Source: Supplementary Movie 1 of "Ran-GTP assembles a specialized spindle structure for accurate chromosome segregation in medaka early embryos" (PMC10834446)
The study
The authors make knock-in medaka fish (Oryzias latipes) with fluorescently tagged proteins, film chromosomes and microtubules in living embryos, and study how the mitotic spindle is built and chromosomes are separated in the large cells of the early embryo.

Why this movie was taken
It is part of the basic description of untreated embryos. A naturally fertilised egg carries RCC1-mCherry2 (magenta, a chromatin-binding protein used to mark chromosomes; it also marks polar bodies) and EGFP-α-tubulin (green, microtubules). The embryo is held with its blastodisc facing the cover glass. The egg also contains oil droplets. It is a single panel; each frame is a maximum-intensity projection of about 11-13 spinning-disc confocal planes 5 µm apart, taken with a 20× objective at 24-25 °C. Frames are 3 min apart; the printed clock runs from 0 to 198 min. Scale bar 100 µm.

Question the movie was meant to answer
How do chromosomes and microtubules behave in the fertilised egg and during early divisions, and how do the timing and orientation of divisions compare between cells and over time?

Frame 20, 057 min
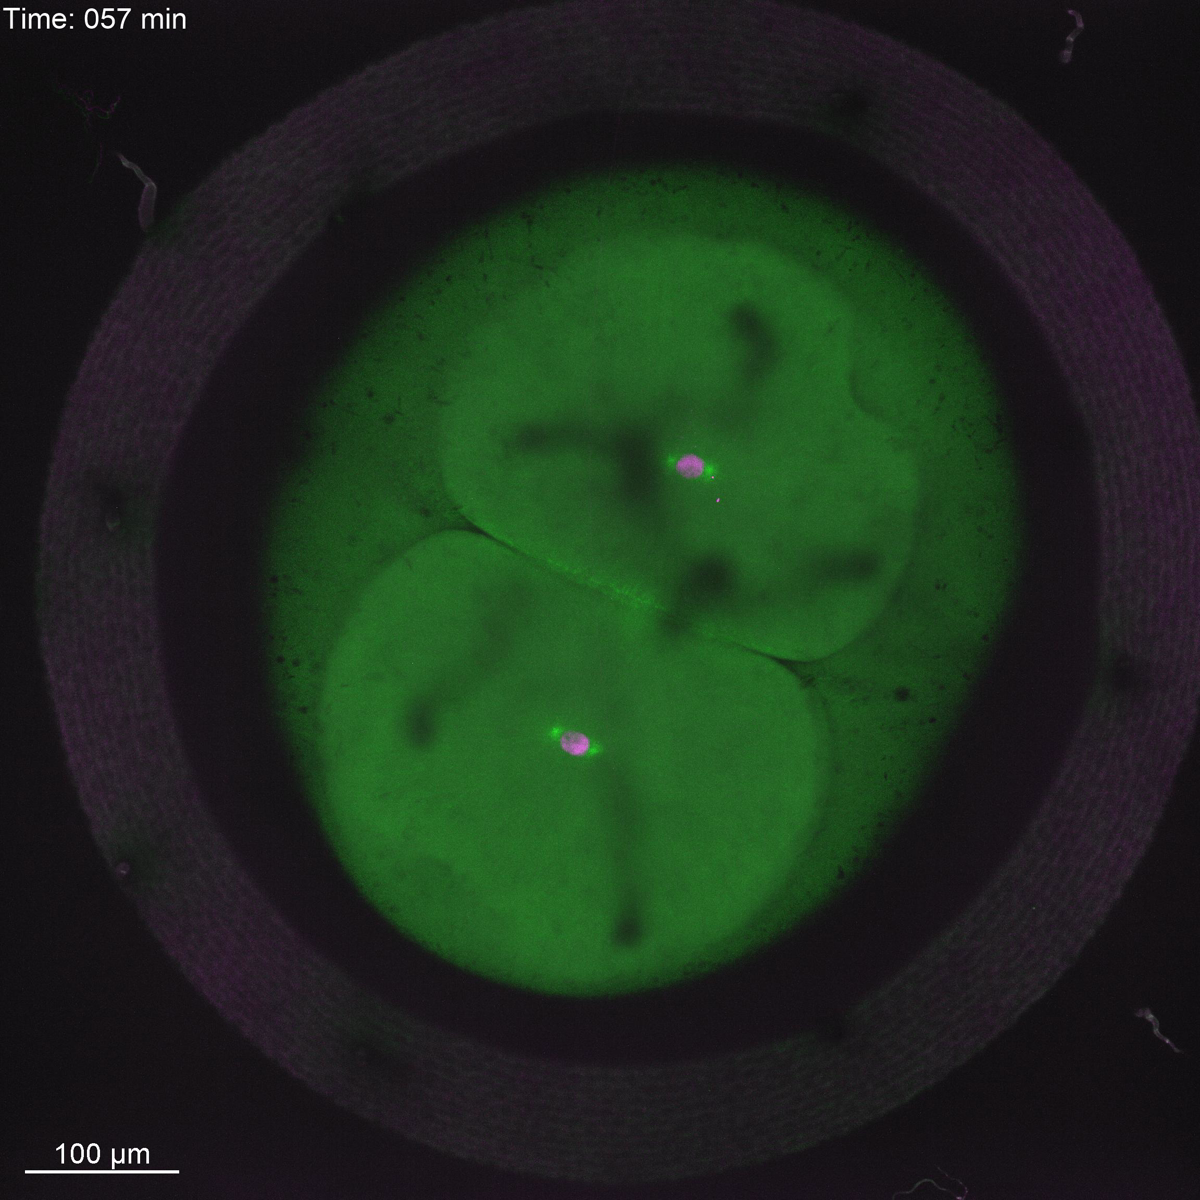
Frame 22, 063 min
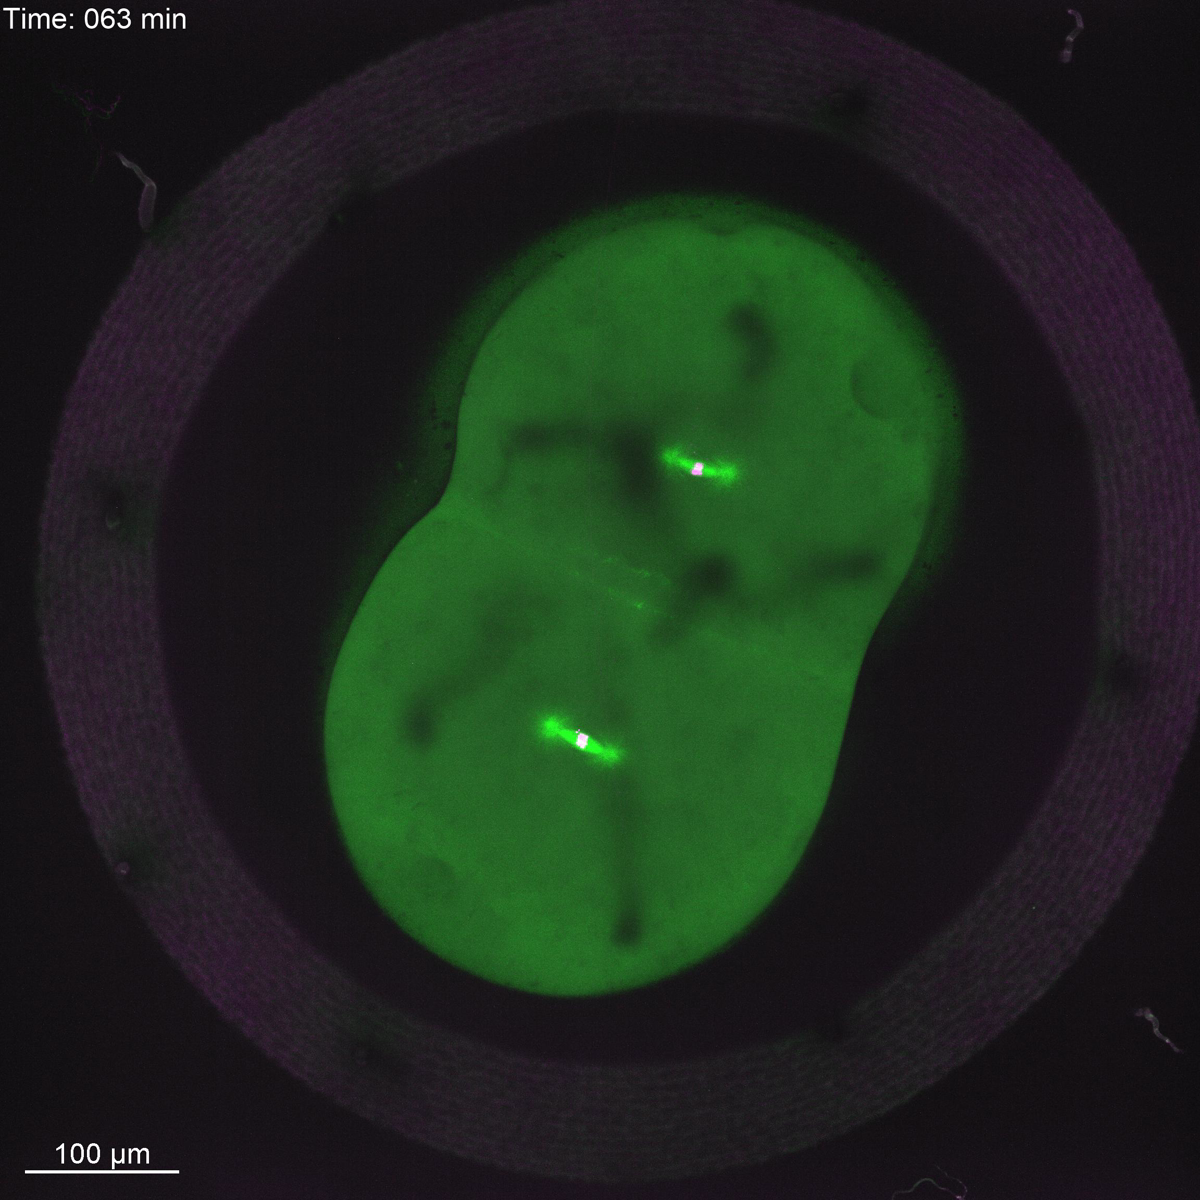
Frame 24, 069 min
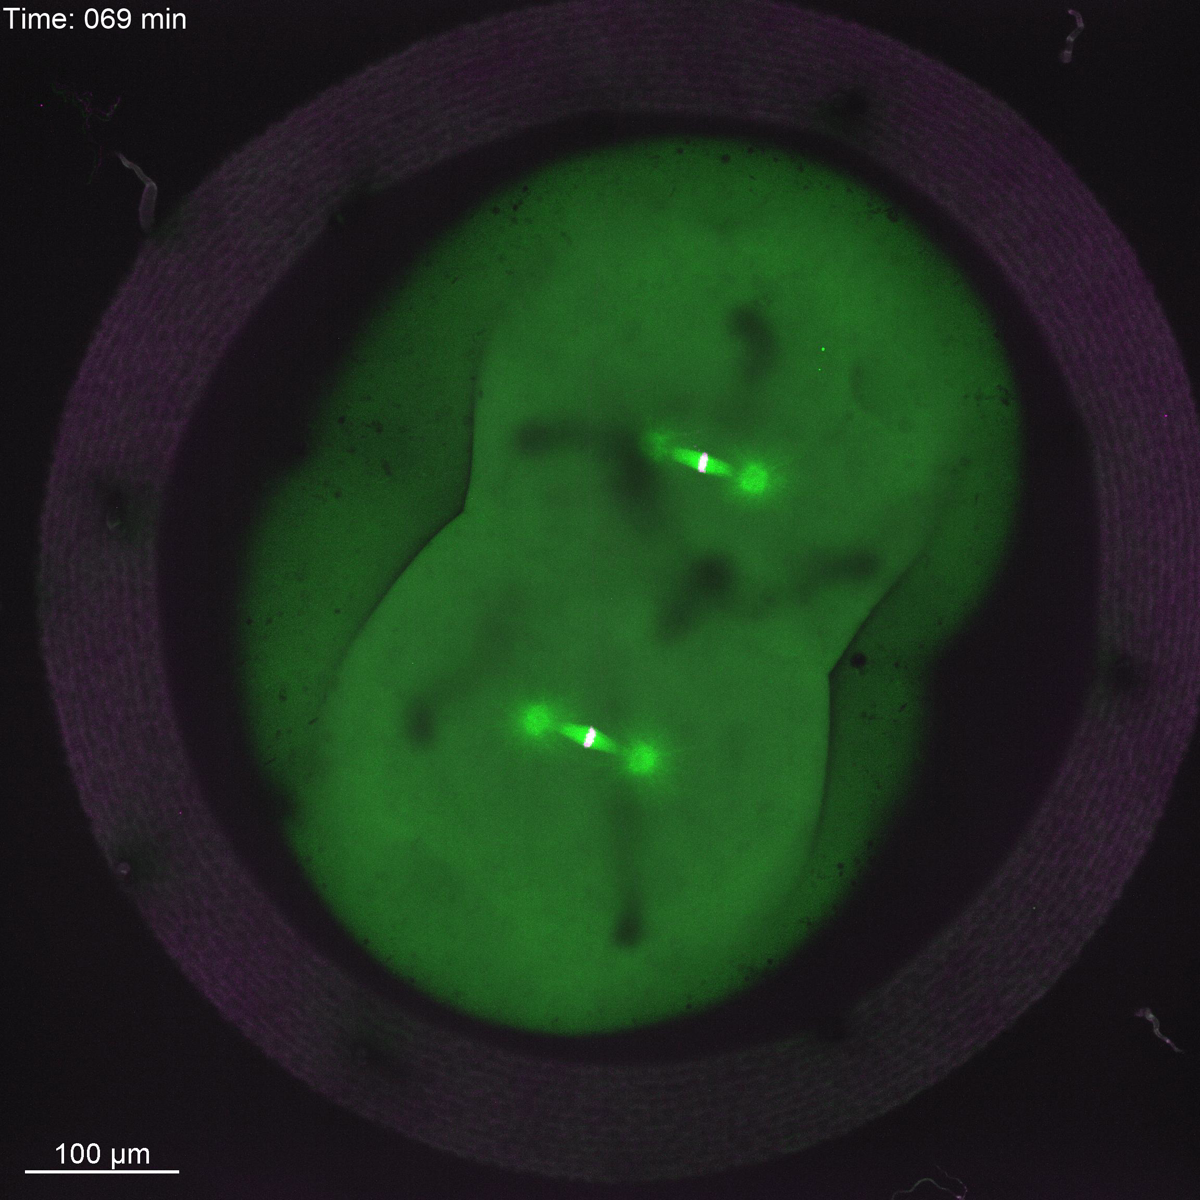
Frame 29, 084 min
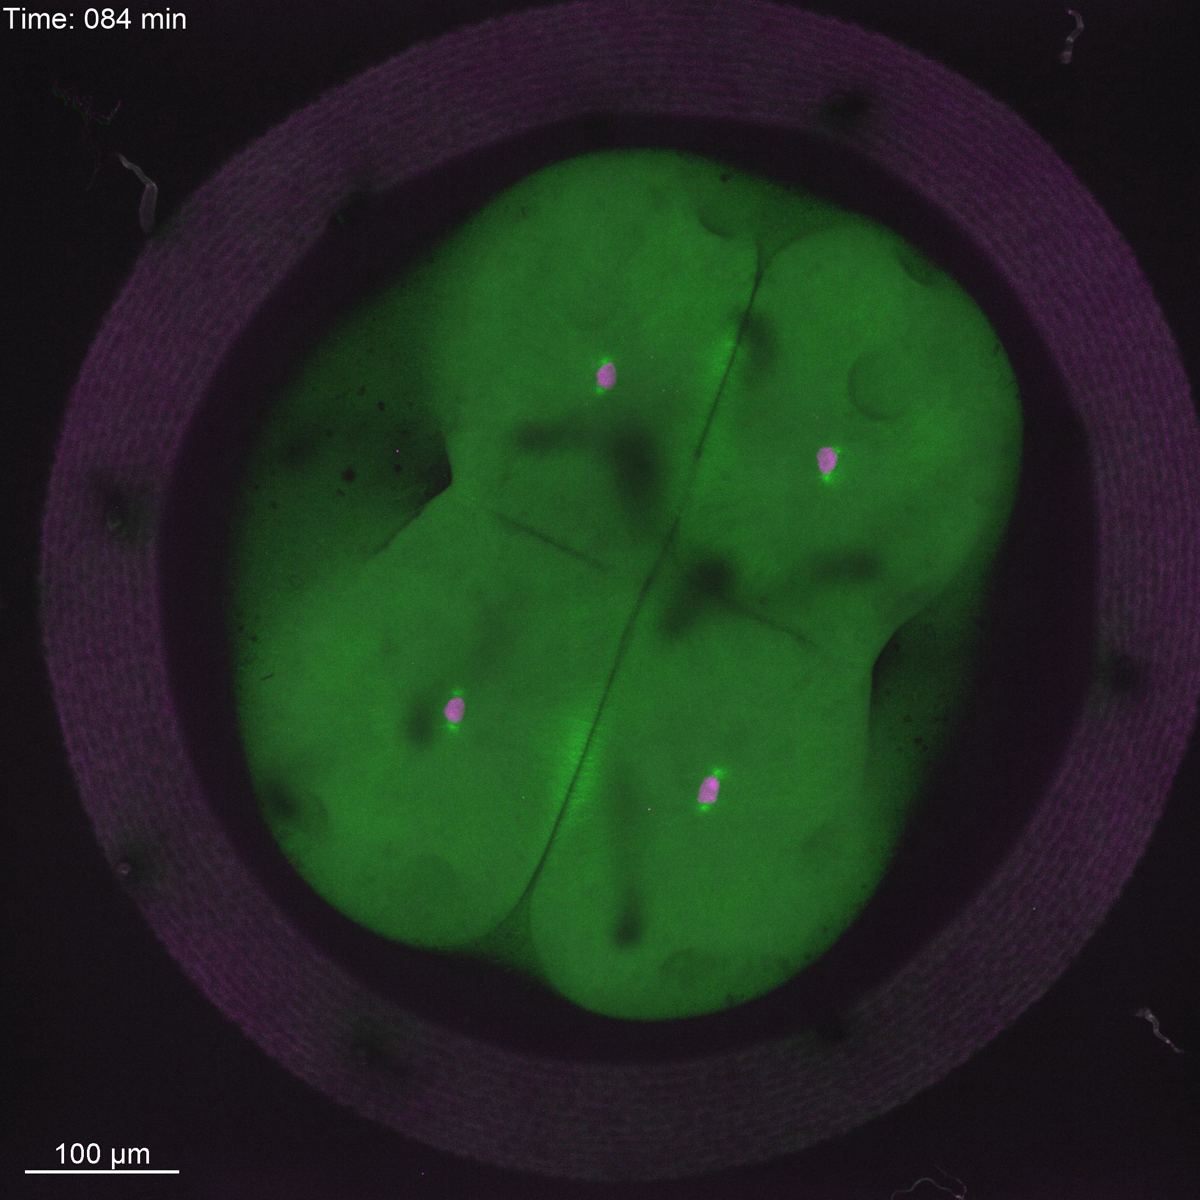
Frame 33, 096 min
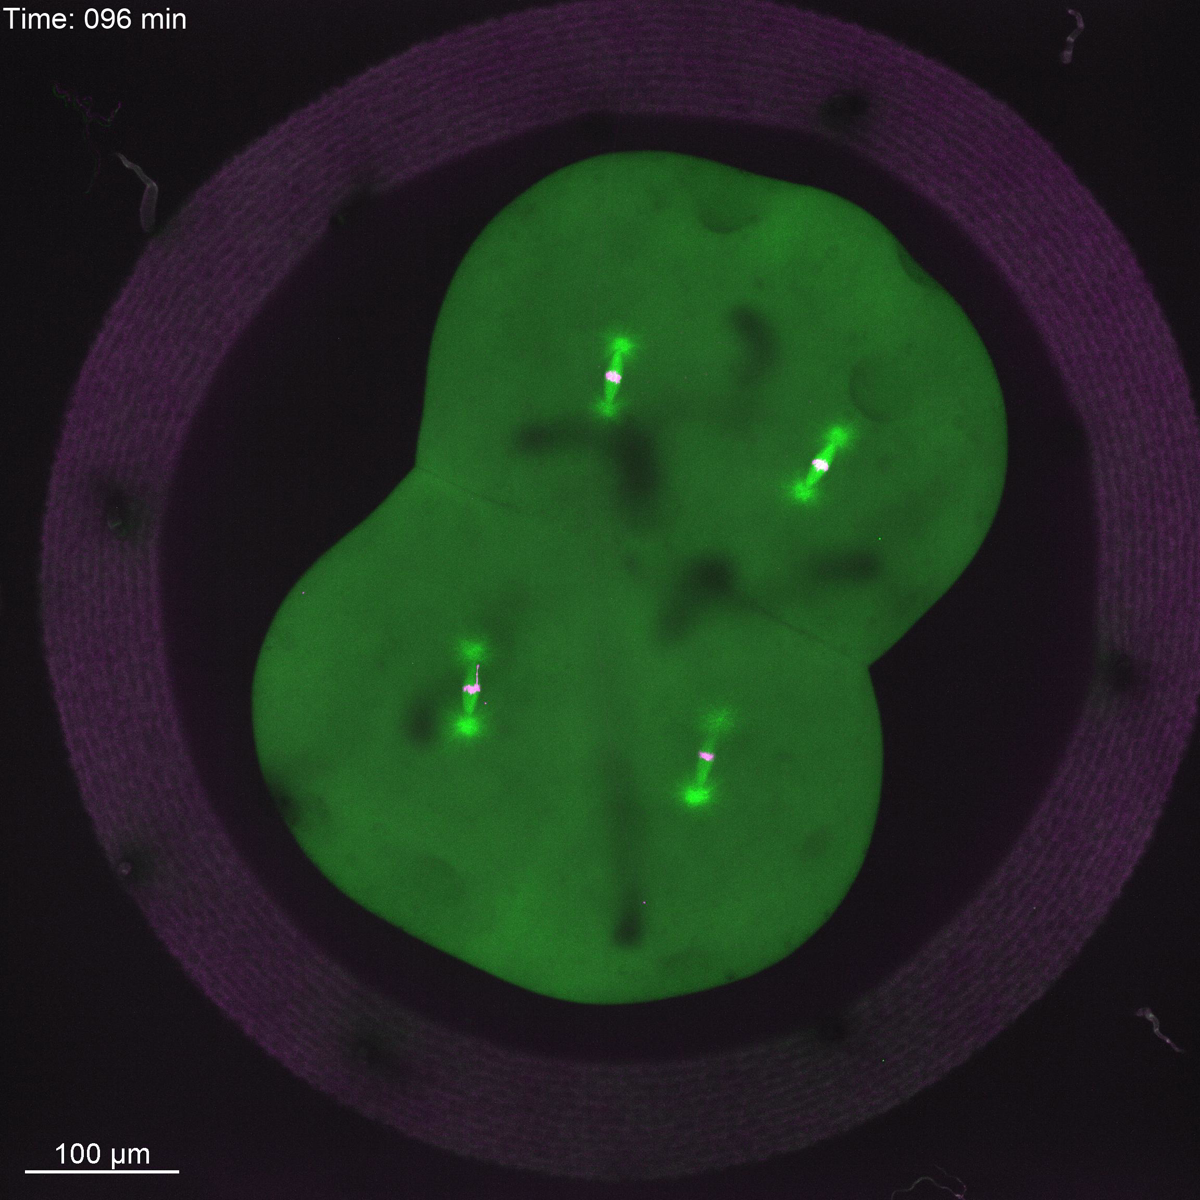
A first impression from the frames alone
Peripheral cytoplasm spreads into view and withdraws once per cell cycle, in phase with mitosis. Seen: the tubulin-containing skirt is wide at 54 min, almost gone at 63, back at 69-84, gone at 96, back at 105-111, gone at 117-129, and returns weakly at 135-141 and about 162. It is smallest around mitotic entry and largest from anaphase to furrowing. The amplitude falls over successive cycles. Inference: a cell-cycle-driven contraction and relaxation of the yolk-cell cortex or cytoplasmic layer may repeatedly pump or drape cytoplasm at the cap margin. The notes mention single episodes but not the repeating phase relation. The projection covers only 50-60 µm of depth, so vertical movement of the margin could contribute.

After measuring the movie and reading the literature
Embryo rim fades from view each cell cycle
In films of three early medaka embryos, the thin rim of cytoplasm around the cells shrank from view as the cells entered mitosis and returned as they finished, but droplets in the rim show that this visible area mixes sideways flow with what looks like sinking below the imaged layer, and depth was not measured.

Two tests that the mechanism needs could not be run: a measurement of depth, because the movies are projections, and a non-cycling control, because none was filmed. What follows is firm for the rhythm and tentative for its cause.

The rhythm is real. I count seven withdrawals of the rim in three embryos: three in the main movie, three in the Ran-mutant embryo of Movie 4, and one weak one in the RCC1-degradation embryo of Movie 5. Beside the west notch, fluorescence falls to background at 63 and 96 min and close to it at 129, returning between; the east notch follows. Spindles are brightest at 66, 96 and 126 min, so the rim is smallest in prometaphase-metaphase. Phase in the other two embryos was judged by eye. Bleaching and scaling are excluded in the main movie by steady central and chorion levels, and its chorion cross-section does not change. A dip before any furrow is clear in one of three embryos only.

What moves is mixed. Droplets in the rim are natural markers, and I examined five edge movements. In the second withdrawal the edge recedes more than 70 µm in two frames while the two droplets followed throughout move 7-10 µm per frame. The following return points the same way, but on poor matches. The first return is ambiguous. Against this, in the first withdrawal droplets flow inward at about 12 µm per frame, over half the edge's speed until its last step, and in Movie 4 both tracked droplets move outward as the rim returns. A blurred ghost where the rim has just vanished suggests sinking. I therefore favour sinking and rising through the imaged slab as the larger part, at about 55%, with true sideways flow as a real component.

Why the rim would sink is unknown. Simple rounding of the cells does not explain it: the cell outline is wider, not narrower, in the second withdrawal, and the cells are already merging into a smooth outline when the rim first disappears. Cap height, cortical tension and yolk-cortex contraction remain inferences.

The parts of the source paper that I examined do not mention it: text, Methods, supplement and review file by keyword, and Figs 1 and 2. Figs 6 and 7, which belong to Movies 4 and 5, were not opened. The nearest opened paper reports cell-cycle-timed bulk flows inside medaka blastodiscs; what remains new is a description of the margin. Its main use is a caution: projected area alone should not be read as cytoplasm spreading.

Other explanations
1. Lateral spreading and withdrawal, the first reader's reading (about 25% as the main cause). For: first withdrawal, and 2 of 2 droplets in Movie 4's return. Against: second withdrawal and, weakly, its return.
2. Yolk-cell cortex contraction as driver (about 10%; overlaps with both). No actin or membrane marker, untested.
3. Whole-egg or stage z movement (about 8%). Against: steady chorion edge in the main movie; repeats in two other embryos. Not checked in Movies 4 and 5, and the egg moving inside a fixed chorion is not excluded.
4. Bleaching, scaling or tubulin brightness (under 2%). Against: steady central and chorion levels and a spatially sweeping edge. Movie 5's fading signal is a real confound there.

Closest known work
Nearest opened: PMC13640693 (by keyword; bioRxiv preprint, Xenopus extract plus Xenopus and medaka embryos). Same: cell-cycle-timed bulk cytoplasmic mechanics in medaka; blastodisc about 500 µm wide and 100 µm thick, thicker than the slab here. Differs: internal flows between asters after mitosis, not the margin. Left as new: only the description of a recurring visible-margin cycle in projections.
PMC8055543 (opened by keyword): zebrafish blastoderm loses contacts with mitotic rounding in late synchronous cleavages. Differs: later stage, deep cells.
PMC10834446 (source, opened): same movie, not described in the parts read.
PMC6264906 (abstract only): starfish oocyte surface contraction waves drive flows. PMC8982894 (abstract only): periodic cortical waves in mouse cleavage.
From memory, leads not tests: zebrafish bulk actin waves (Shamipour 2019), classical fish blastodisc pulsation, Xenopus surface contraction waves. Searches in checks found nothing on the medaka margin; old fish literature is largely outside the index.

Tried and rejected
Global threshold areas mix rim and cells. First droplet script returned nothing. All-round tracker follows background texture once the rim is gone (about 150 'points'), not used; the restricted tracker finds none in most empty frames. Edge-blur test failed because its plateau ran into the bright cells. Tracks with scores under 0.6 discarded. Footprint minima near 156 and 183 min are cell outline, not rim. The explanation that individual blastomere rounding narrows the cap is not supported by a check areas.

